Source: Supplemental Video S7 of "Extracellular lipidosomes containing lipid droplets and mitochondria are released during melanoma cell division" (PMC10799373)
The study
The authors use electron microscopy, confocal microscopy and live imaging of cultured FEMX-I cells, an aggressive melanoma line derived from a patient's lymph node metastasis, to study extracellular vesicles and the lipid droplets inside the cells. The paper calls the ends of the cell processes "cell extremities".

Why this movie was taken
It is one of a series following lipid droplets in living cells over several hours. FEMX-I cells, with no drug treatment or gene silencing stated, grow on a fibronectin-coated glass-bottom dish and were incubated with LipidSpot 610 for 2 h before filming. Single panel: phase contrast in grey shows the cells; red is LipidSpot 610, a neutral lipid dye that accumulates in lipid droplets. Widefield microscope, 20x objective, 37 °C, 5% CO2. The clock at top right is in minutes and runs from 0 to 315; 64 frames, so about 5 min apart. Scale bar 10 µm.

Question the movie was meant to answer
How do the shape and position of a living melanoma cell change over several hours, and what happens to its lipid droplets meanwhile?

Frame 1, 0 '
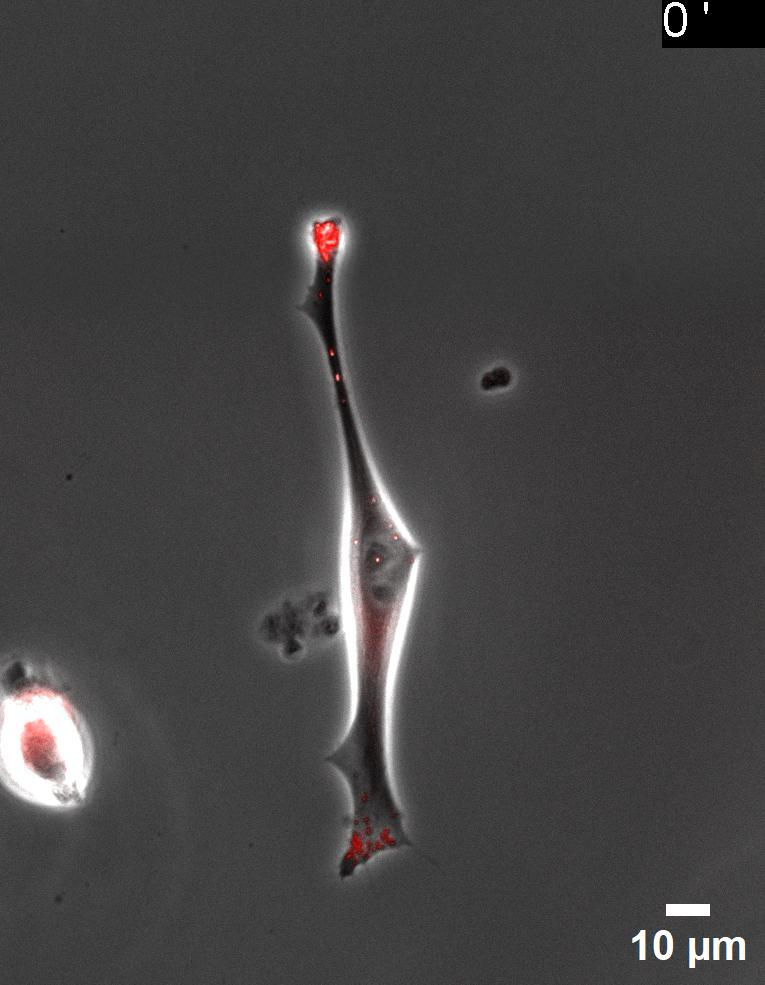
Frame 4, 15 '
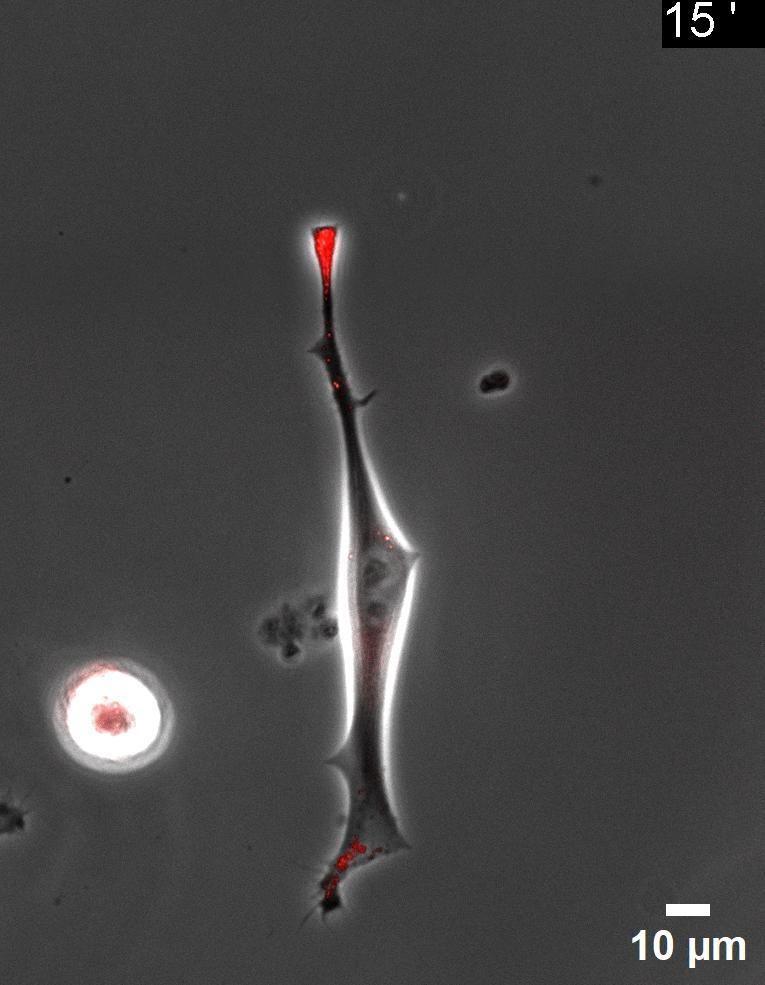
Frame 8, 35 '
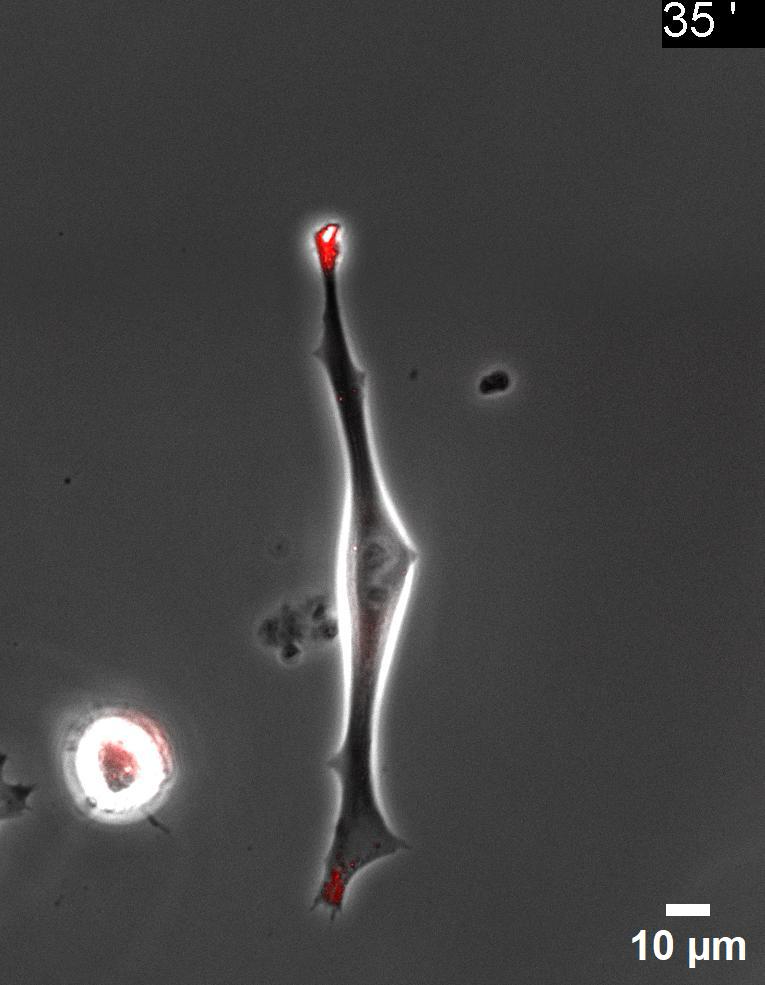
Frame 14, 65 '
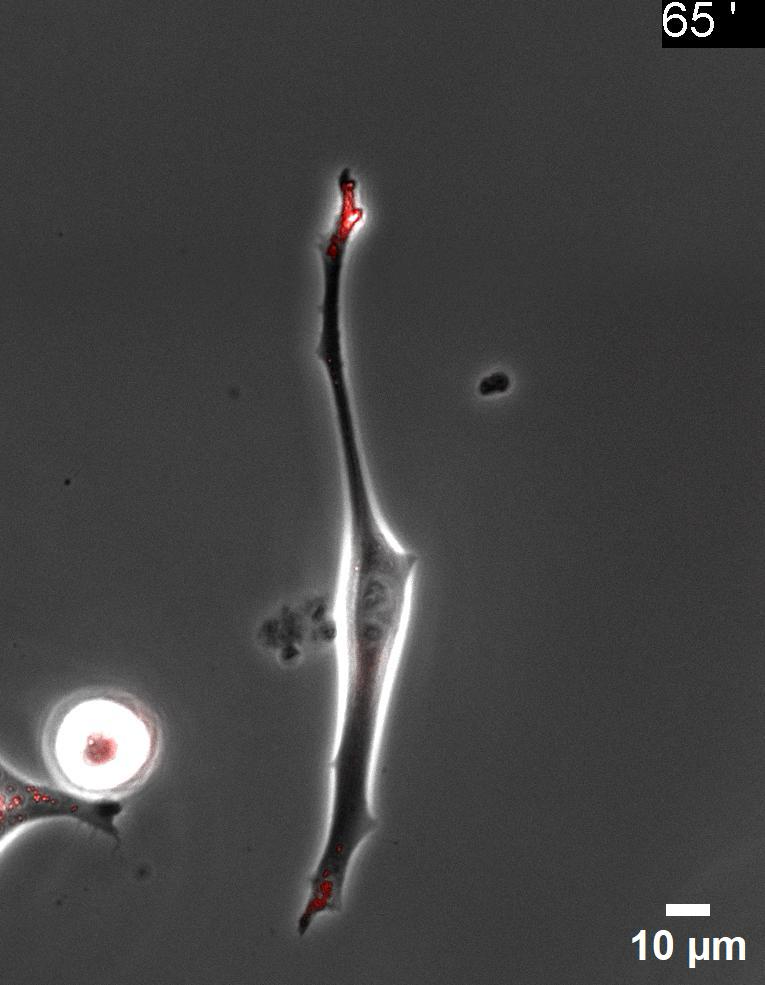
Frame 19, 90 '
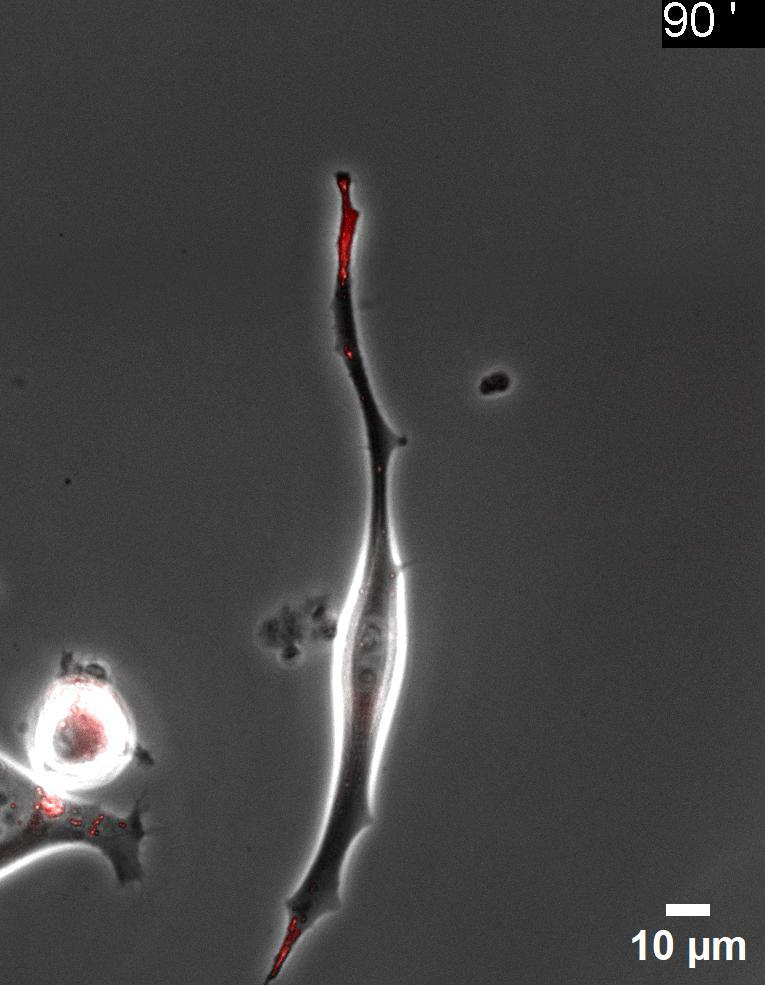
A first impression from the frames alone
When two corners compete, the droplet-loaded corner survives. Seen: in the main cell, droplets leave one fan corner and collect in the other by 15 min. The loaded corner becomes the process, and the other is drawn in by about 65 min. In the respread neighbour (215-260 min), droplets gather at one of two corners; the poorly loaded corner disappears by about 270 min and the loaded one becomes the pointed process. Inference: droplets either mark the corner with stable microtubules or help it persist through local lipid supply. This is only two cases, so chance is possible. The final fork (305-315 min) is an unresolved test, with the older branch carrying most droplets.

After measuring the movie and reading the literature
Droplets sometimes leave a corner before it withdraws
In two of five droplet-carrying ends that were seen to withdraw in these melanoma cells, the fat droplets left about 35-45 minutes beforehand; the other three withdrew or were cut off with droplets still in them, so droplets do not reliably protect an end or predict its loss.

What could not be tested comes first. Whether droplets help a corner survive needs droplet depletion, a cytoskeletal label and blind scoring of many forks; none is available here. The check that could be made, whether loaded ends are spared, went against the idea.

The events themselves are largely as described. The lower end of the main cell begins as a fan with droplets in both corners. By 25-30 minutes, not 15, they have left the right corner. That corner stays in place, empty, until about 55 minutes and is then drawn in. In the neighbour, a corner with a few droplets outlasts one with none or one, but it was also the longer corner throughout. In Video S1 a corner holding 3-8% of the local red loses its last droplets at about 390 minutes and flattens by about 436-440. In Video S2 a bare corner is absorbed.

Counting forks with a clear loser in wild-type cells, the more loaded corner outlasted the other in four of five. The exception is the upper end of the main cell at 50-70 minutes, where the part drawn in held about as much red as the winner and emptied only as it withdrew. Three further forks had no loser. Four of five, chosen without blinding, is too few to separate from chance.

Emptying before withdrawal is seen in two of the five loaded ends that were lost. The other three were the upper portion just described, the lower process of this same cell, which withdraws at 250-260 minutes and leaves a droplet body, and a loaded process detached in Video S6. In one CD133-deficient cell, nearly droplet-free processes persist for hours and short corners are still lost, although loss of CD133 is itself a confound.

My preferred reading is that droplets follow growth more than they direct it. The left fan tip lengthened before the droplets sorted. Droplet and tip movements agree best with no delay, and somewhat better with droplets behind than ahead at two ends of one cell; a third, poorly tracked stretch did not show this. Transport, adhesion and tension are inferred.

The source paper already reports droplets moving between two new extremities and leaves the mechanism open. It uses this movie only for the released droplet body. Late choice between competing fronts is known in neutrophils. What remains new is a delay of about 35-45 minutes between emptying and withdrawal, in two forks.

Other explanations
1. Droplets stabilise the corner. For: 4 of 5 forks have the more loaded corner outlasting the other; in 2 of them clearance came about 35-45 min before withdrawal. Against: 3 of 5 loaded ends that were lost were not emptied first (top portion, lower process, S6 left process), and nearly droplet-free processes of one CD133-deficient cell persist for hours (CD133 loss is a confound). About 10%.
2. Geometry and tension: the longer corner survives and droplets pool in it. For: the winner was also longer in the fan from 5 min and in the neighbour throughout. Against: in S1 the lower corner emptied while the tip separation stayed about 70-75 px. Corner width was not measured. About 25%.
3. Chance with few, unblinded cases. 4 of 5 is not distinguishable from even odds. About 10% as the whole account.
4. Imaging artefact: focus flicker in S1 and phase-white pixels corrupt red values. Single droplets are seen leaving in-focus corners in the fan. Under 5%, except for the top-end figures.

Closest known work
Nearest that I opened: PMC10799373, the source (passages): same cells and same droplet transfer between two new extremities; no outcome or timing. What is left as new is the timing of emptying before withdrawal, in 2 forks.
PMC10150694 (opened, passages): neutrophils commit late between two fronts; early asymmetries do not predict the winner, and the losing front commits to retraction. No droplets, confined fast cells.
PMC7265309 (opened, passages): dendritic-cell protrusions retract after local microtubule loss. No droplet tracking in the passages.
PMC8963884 (not opened, abstract only): polarised trafficking is directed to protrusions with a 20-min delay in RPE1 cells; same idea that cargo follows, different cargo.
PMC3911915, PMC12757058 (not opened, abstracts only): competition between neurites or protrusions.

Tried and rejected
Lag analysis of the lower end at frames 1-17: segmentation failed in frames 1-5, 11 and 15; its result (+1 = -0.22, -1 = -0.28) does not favour following. Fixed-radius load in the neighbour fails at 235-240 min. S1 frame 140 not used: a second cell overlaps. S2 overlapped corner pair not used as a contest: its partner corner is not lost; my first version wrongly called it a win for the empty corner. My first version also called the top portion full while withdrawing; it emptied during withdrawal. S6: no clean pair. Searches for droplets in protrusions found no direct match, weak evidence of absence.

